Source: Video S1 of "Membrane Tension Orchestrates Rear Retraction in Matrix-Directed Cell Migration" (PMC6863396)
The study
The authors film human A2780 ovarian cancer cells moving in fibrous 3D cell-derived matrix (CDM, made by fibroblasts that are then removed) and on flat gels of graded stiffness, and ask how cells complete the migration cycle.

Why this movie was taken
It is part of the basic description of migrating cells. Cells express mEmerald-Lifeact, which labels F-actin, shown in a red-hot colour table (dark red is dim, yellow to white is bright). Imaging is live spinning disc confocal. The caption lists three parts: (I) a cell in unperturbed CDM, 10 min; (II) a cell in CDM locally softened with trypsin beads, softened region to the left and unperturbed stiffer region to the right, 5 min; (III) a cell on a 2D fibronectin-coated polyacrylamide gradient gel, soft left and stiff right, 10 min. The first frame is a title card for part I; the last frame is stamped 600 s. It is unsure which part the last frame belongs to, and the clock may restart with each part. No scale is given.

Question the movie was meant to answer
How do the cell's outline, position and F-actin signal change over minutes at its different ends, and how do the matrix settings compare?

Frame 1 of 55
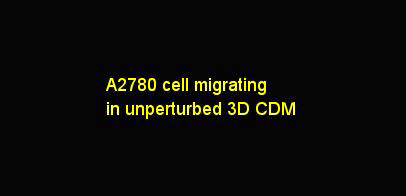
The system is a single A2780 ovarian cancer cell crawling through cell-derived matrix, the fibronectin- and collagen-rich mesh that fibroblasts leave behind once they are removed. To move, such a cell must coordinate its two ends. At the front, actin polymerisation pushes out protrusions, and integrins grip the fibres and couple them to the actin network. At the rear, adhesions must let go and the cell body must be drawn forward, classically through RhoA-driven actomyosin contraction, with membrane tension and actin assembly at the back as other possible contributors. Integrins also sense resistance, so a softer or stiffer matrix could change how strongly each end holds, pulls or releases.

Lifeact binds F-actin, so its signal will report where filaments accumulate, though not whether they are pushing, contracting or newly assembled. The experiment compares this behaviour in intact matrix, across a locally softened zone, and on a flat stiffness gradient, which removes the fibres but keeps a mechanical cue.

No cell is visible yet: this title card only announces the unperturbed 3D matrix. The cell's polarity, shape and actin distribution are therefore still unknown, and the coming frames should supply the baseline, particularly whether the rear slides steadily or retracts in bursts.

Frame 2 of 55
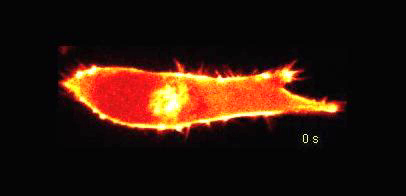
The cell is already polarised along one axis, with two very different ends. One end splits into two arms whose tips are rich in F-actin, one of them bristling with fine spikes. This is probably the front, with actin-driven protrusions exploring separate matrix fibres, although the fibres themselves are unlabelled. The opposite end tapers to a short point with a few F-actin-rich spots and is probably the rear, but one time point cannot prove direction.

The large, dim oval near that tapered end is probably the nucleus, which excludes filaments. A compact Lifeact-rich cluster lies beside it, toward the forked end. Its position fits the centrosome–Golgi or recycling-endosome region, where actin can assemble on membranes, though it could also be accumulated reporter. Continuous cortical F-actin lines both flanks, a scaffold on which myosin could generate tension. If the rear is correctly assigned, the nucleus sits just ahead of it and should advance as the rear does.

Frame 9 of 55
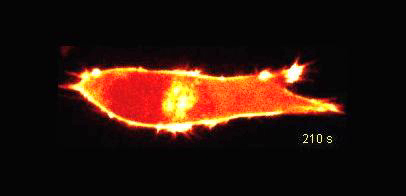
The cell's rear is now moving forward, which confirms the polarity I guessed: the tapered end is the back. Over 210 s its body margin slides toward the forked end, gradually from frame to frame rather than in one snap, leaving thin F-actin-containing spikes behind it. These are probably retraction fibres, membrane tethers still held by matrix adhesions, so the rear seems to be peeling away while some contacts persist.

The nucleus and the actin-rich cluster move the same way by about as much, so the rear half advances as a unit. The forked front makes no clear net gain: its longer arm thins and draws back slightly until 150 s, then returns. The cell body therefore shortens slightly. Rear retraction is outpacing protrusion for now, as contraction or release of stored tension would allow; Lifeact alone cannot separate these.

The front is still active: the spiky arm's tip accumulates F-actin from about 90 s while the longer arm's tip dims, so actin assembly may be shifting between arms, probably reinforcing a protrusion or adhesion on the spiky one. A spiky F-actin patch also builds on the flank beside the cluster.

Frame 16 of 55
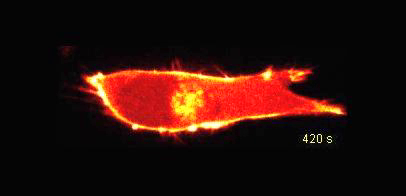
The rear keeps retracting, but unevenly: the margin creeps until about 330 s, then moves four to five times faster over the next 90 s, most of it between 330 and 390 s, still without a single snap. Its pointed tip collapses into a steep, blunt edge and leaves faint threads behind, while an F-actin-rich corner on one side lags. Probably the adhesions that drew the rear into a point gave way or weakened, so the load now falls on that remaining corner.

Cortical F-actin stays prominent along the retreating edge although the whole cell dims, probably from bleaching or a slight focus change. It could be a contractile cortex or newly assembled actin pushing the rear. The nucleus and actin-rich cluster shift forward less than the margin, which narrows the cytoplasm behind the nucleus.

At the front, the spiky arm loses F-actin by 330 s, more than the neighbouring spot, so the earlier build-up was transient. Meanwhile the longer arm's tip gains F-actin to a brief peak at 330 s, then fades by 420 s, so the two arms are not most active together. Whether the longer arm advances cannot be told, because its tip lies at the image border. The cell shortens.

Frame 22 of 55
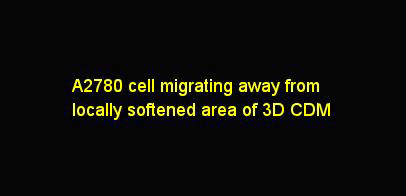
The rear slows after its fast phase: from 420 to 570 s its margin moves at less than half the fast rate, and the nucleus and actin-rich cluster only creep forward. The F-actin-rich corner that had resisted holds until about 450 s, then slides forward faster than the neighbouring margin, though it stays the rearmost point and keeps trailing threads. Its adhesions have probably weakened, so release has passed from one part of the rear to the next. Cortical F-actin lines the back in fast and slow phases alike, so its presence alone does not set the pace. Whole-cell Lifeact signal stops falling and partly recovers by 570 s, so bleaching cannot be the whole reason for the earlier dimming.

The front becomes more active. The longer arm sprouts a side spike by 510 s, then gains F-actin and a small new protrusion by 570 s, as renewed actin assembly would produce.

The actin-rich cluster keeps rearranging, at times into a ring, perhaps filaments around membrane compartments. The spiky flank patch stays roughly in place, consistent with matrix attachment.

The title now introduces a cell leaving softened matrix, which should place its rear on the softer side.

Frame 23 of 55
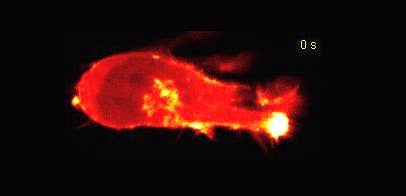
A second cell, now in locally softened matrix, is polarised much like the first, so this front–rear organisation also forms across a stiffness difference. Given the caption and title, the broad, rounded end holding the nucleus is the rear on the softened side, and the narrow, forked end is the front in stiffer matrix. F-actin is concentrated in one spiky front tip, probably a protrusion or strong adhesion, while the other arm spreads as a dimmer, spiked fan.

An F-actin-rich cluster again sits just ahead of the nucleus, and a spiky patch marks one flank, probably a matrix contact. The rear cortex is thin and even apart from one small F-actin-rich spot, perhaps a remaining attachment.

This blunt rear could reflect weaker anchorage in softened matrix, or simply a cell caught after retraction. The clock has restarted, so there is no motion to judge yet.

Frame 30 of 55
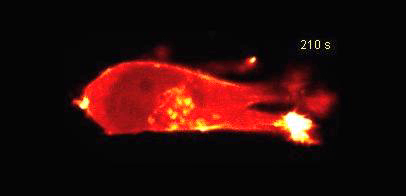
The cell is crawling out of the softened zone toward stiffer matrix, but its front is far outpacing its rear, so it lengthens, whereas the first cell shortened. The F-actin-rich front tip advances about three times as far as the rear's apex over 210 s, repeatedly reshaping its spikes and keeping its dense actin, consistent with continual assembly in a protrusion that grips the matrix. The rear margin hardly moves until about 180 s. The other arm loses its spiked fan by 60 s and continues forward as a dim, rounded lobe, perhaps partly out of focus.

The rounded rear is drawn into an angular cone, with an F-actin spot at its apex, a trailing thread and a second corner on one side. It probably still holds matrix there and is stretched as the body moves ahead, which weakens my suggestion of poor anchorage. The spot itself creeps forward, so any attachment slides or turns over.

The nucleus and cluster advance too, and the nucleus moves away from the lagging rear margin. A push from behind is therefore less likely than a pull from the front here. The cluster resolves into discrete granules and small rings, favouring actin around membrane compartments. The flank patch loses its spikes, probably as that contact weakens.

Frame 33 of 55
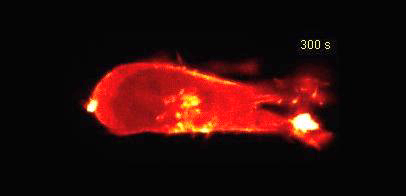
The rear now lets go: after barely moving until 180 s, its margin advances faster between 180 and 270 s, then slows, so the second cell also has a fast retraction phase, without a single snap. It keeps pace with the front, and the cell stops lengthening as it moves toward stiffer matrix. As the back comes forward it relaxes from an angular cone into a dome: its side corner smooths out and the trailing thread shrinks. The apical F-actin spot dims briefly at 240 s, then becomes compact and stronger by 300 s. The hold at the back has probably weakened, releasing the stretch built up while the front led, with the spot travelling as a condensed adhesion remnant or local contractile focus.

At the front, the dense F-actin mass loses its spikes and contracts into a smaller core, while a dimmer lobe extends ahead of it, so the leading membrane need not be the most actin-rich. The other arm makes short-lived F-actin streaks and spots, probably probing contacts, but gains no ground. The nucleus and granular cluster advance with the rear, and the cluster's rings become irregular clumps.

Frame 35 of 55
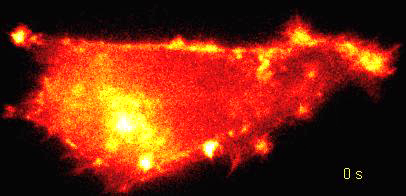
A third cell, now on the flat gradient gel, must crawl without fibres to follow, and its contacts are spread around its whole outline. Its broad end on the soft side, presumably the rear given the title, is held out into several corners and fine spikes, one ending in an F-actin-rich knob on a short stalk. These are probably lingering adhesions or retraction fibres. The opposite end narrows into a spiky, F-actin-rich extension toward stiffer gel, rather than the forked front of the matrix cells.

One flank is nearly straight and lined with F-actin between its corners, as a cortex under tension between adhesions would be. Actin foci stud the other flank, probably contacts or small protrusions.

The broad end also holds a diffuse Lifeact-rich mass, which could be F-actin around internal membranes or simply thicker cytoplasm. The nucleus is not clearly outlined, so its order relative to this mass cannot be compared with the matrix cells. The clock has restarted, so direction and rear behaviour remain untested.

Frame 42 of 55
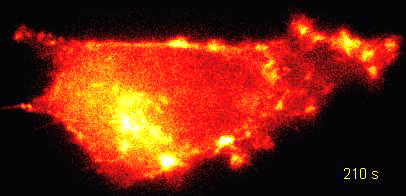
The third cell is peeling its rear off the soft gel while its front makes little net gain, so direction is confirmed and the cell shortens slightly. Release differs between corners. One stays put until about 60 s, slides forward by 150 s, then slows, narrowing into a cone that trails a thin thread. The other corner's knob stays in place but loses most of its F-actin as its stalk lengthens and becomes beaded. Both are probably retraction fibres held by residual adhesions, so such tethering does not require matrix fibres.

The rear margin between them barely moves until about 60 s, then comes forward without a snap. The lower flank moves about twice as far as the upper margin, loses its spikes and becomes smoother, as a cortex under tension might. Two strong F-actin foci on that flank also move forward, probably as sliding or remodelling contacts, whereas those on the straight flank show little net movement.

At the front, the dense F-actin mass breaks into several changing foci, suggesting rapid turnover without net advance, though the tip lies near the image border. The internal Lifeact-rich mass advances steadily, about as far as the upper rear margin, so the cell contents move with the rear.

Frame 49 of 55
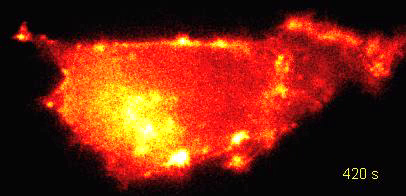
The third cell keeps drawing its rear off the soft gel by local release, but more slowly than before, especially along the lower flank. The rear cone loses its long thread by 270 s, then shortens steadily into a stub, and a finer thread beside it is gone by 360 s, so those tethers have probably detached or been reeled in. The upper knob stays put and recovers some F-actin, so the fading there was not the end of that contact. As it holds, the margin between the two corners moves forward and bows inward, as a cortex under tension between anchors would. The slower pace fits a rear still held at the knob, though motor activity could also have dropped.

The internal Lifeact-rich mass and two strong foci on the lower flank advance with this margin, while a neighbouring focus and the straight-flank foci barely move, so only some contacts slide or remodel.

At the front, separate foci merge into strong streaks by 300 s, then fade into a dimmer band, consistent with actin turnover. The tip meets the image border, so its gain cannot be measured, but the thin region below it fills forward slightly.

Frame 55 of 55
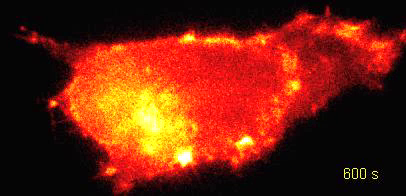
The third cell's upper rear tether, its longest-lasting one, is now giving way, and the rear speeds up again. The tether's knob fades from about 450 s and splits by 510 s, and what remains of its F-actin then slides toward the cell body, leaving a faint tip behind, probably as residual adhesion is lost. The upper margin comes forward about twice as fast as in the previous interval, and its inward bow rounds into a dome, as a cortex under tension would when an anchor weakens. A small middle spot still lags, and the lowest corner spreads short spikes outward, so release remains piecemeal.

The internal mass and both strong lower-flank foci creep forward, while the focus beneath them fades. The main straight-flank focus now drifts forward too, so that contact is not permanently fixed. An arc of F-actin foci, where the thick body meets the thin front, also advances. A faint oval, dim in Lifeact, lies between the mass and this arc and may be the nucleus, which would place the mass behind it.

The front fills the notch below its tip and sends up spikes from 540 s, consistent with renewed assembly. All three cells retract unevenly, with slow and faster phases, but single cells cannot isolate a matrix effect.

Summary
Each A2780 cell migrates with a polarised body. Its front assembles F-actin in protrusions that probably grip the substrate, while its rear releases contacts and draws the body forward. In intact matrix, the first cell's rear creeps until about 330 s, moves four to five times faster until 420 s, then slows. It blunts from a point while one F-actin-rich corner holds, and that corner follows after 450 s; the cell shortens because its front gains little. In the partly softened matrix, the second cell's front leads while its rear margin hardly moves until 180 s, so the cell lengthens and the rear is drawn into a cone. The rear then comes forward faster until about 270 s and rounds into a dome. On the gradient gel, the third cell peels off its rear corners piecemeal over 600 s, quickly at first, slowly from about 240 to 450 s, then faster as its longest-lasting tether fades and gives way. Residual adhesion probably sets where the rear lags, with cortical tension as a likely driver, but neither was measured.

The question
The movie answers the first half clearly and the comparison only partly. In every setting the rear moves unevenly, in slow and faster phases but never in a single snap, with cortical F-actin or foci at lagging corners (frames 2–21, especially 13–16; 29–32; 37–43 and 50–55). The fronts reshape F-actin within minutes: it brightens at different times in the first cell's two arms, stays dense in the second's tip before contracting (frames 23–33), and merges and fades in the third's. Matrix cells have forked fronts; the gel cell has a single extension that broadens. Matrix-supported and flat cells both keep tethers. With one cell per setting, unequal durations, no scale and the first and third cells' front tips near the image border, differences cannot be assigned to stiffness or dimensionality.

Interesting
First, both matrix cells carry an F-actin-rich cluster just ahead of the nucleus, with rings or granules that rearrange as it advances. The gel cell's diffuse mass may instead lie behind its faintly visible nucleus, so this order may not be fixed. The cluster could be actin on endosomes or Golgi; its presence is clear, its identity uncertain. Co-imaging Rab11, Golgi, nuclear and centrosome markers with a second actin probe would test this.

Second, rear contacts release one after another, and each cell's faster phase accompanies loss of a pointed or tethered shape. Load may pass to the remaining contacts until they yield. Simulations of rear retraction can also give sustained or cyclic bursts (PMC7984637), so changing contractile signalling is an alternative. The sequence is clear, the cause a guess. Paxillin imaging with a RhoA sensor and traction microscopy, plus laser cutting of one tether, would test it.

Third, the two matrix cells move the nucleus differently. The first cell's rear margin gains on the nucleus after 210 s, as pushing from behind might allow; the second's nucleus advances before its rear does, which favours pulling from the front. In other confined cells both forces can act (PMC11338266). Confidence is low. Labelling the nucleus and locally inhibiting rear myosin, or disrupting the LINC complex, would help separate these.

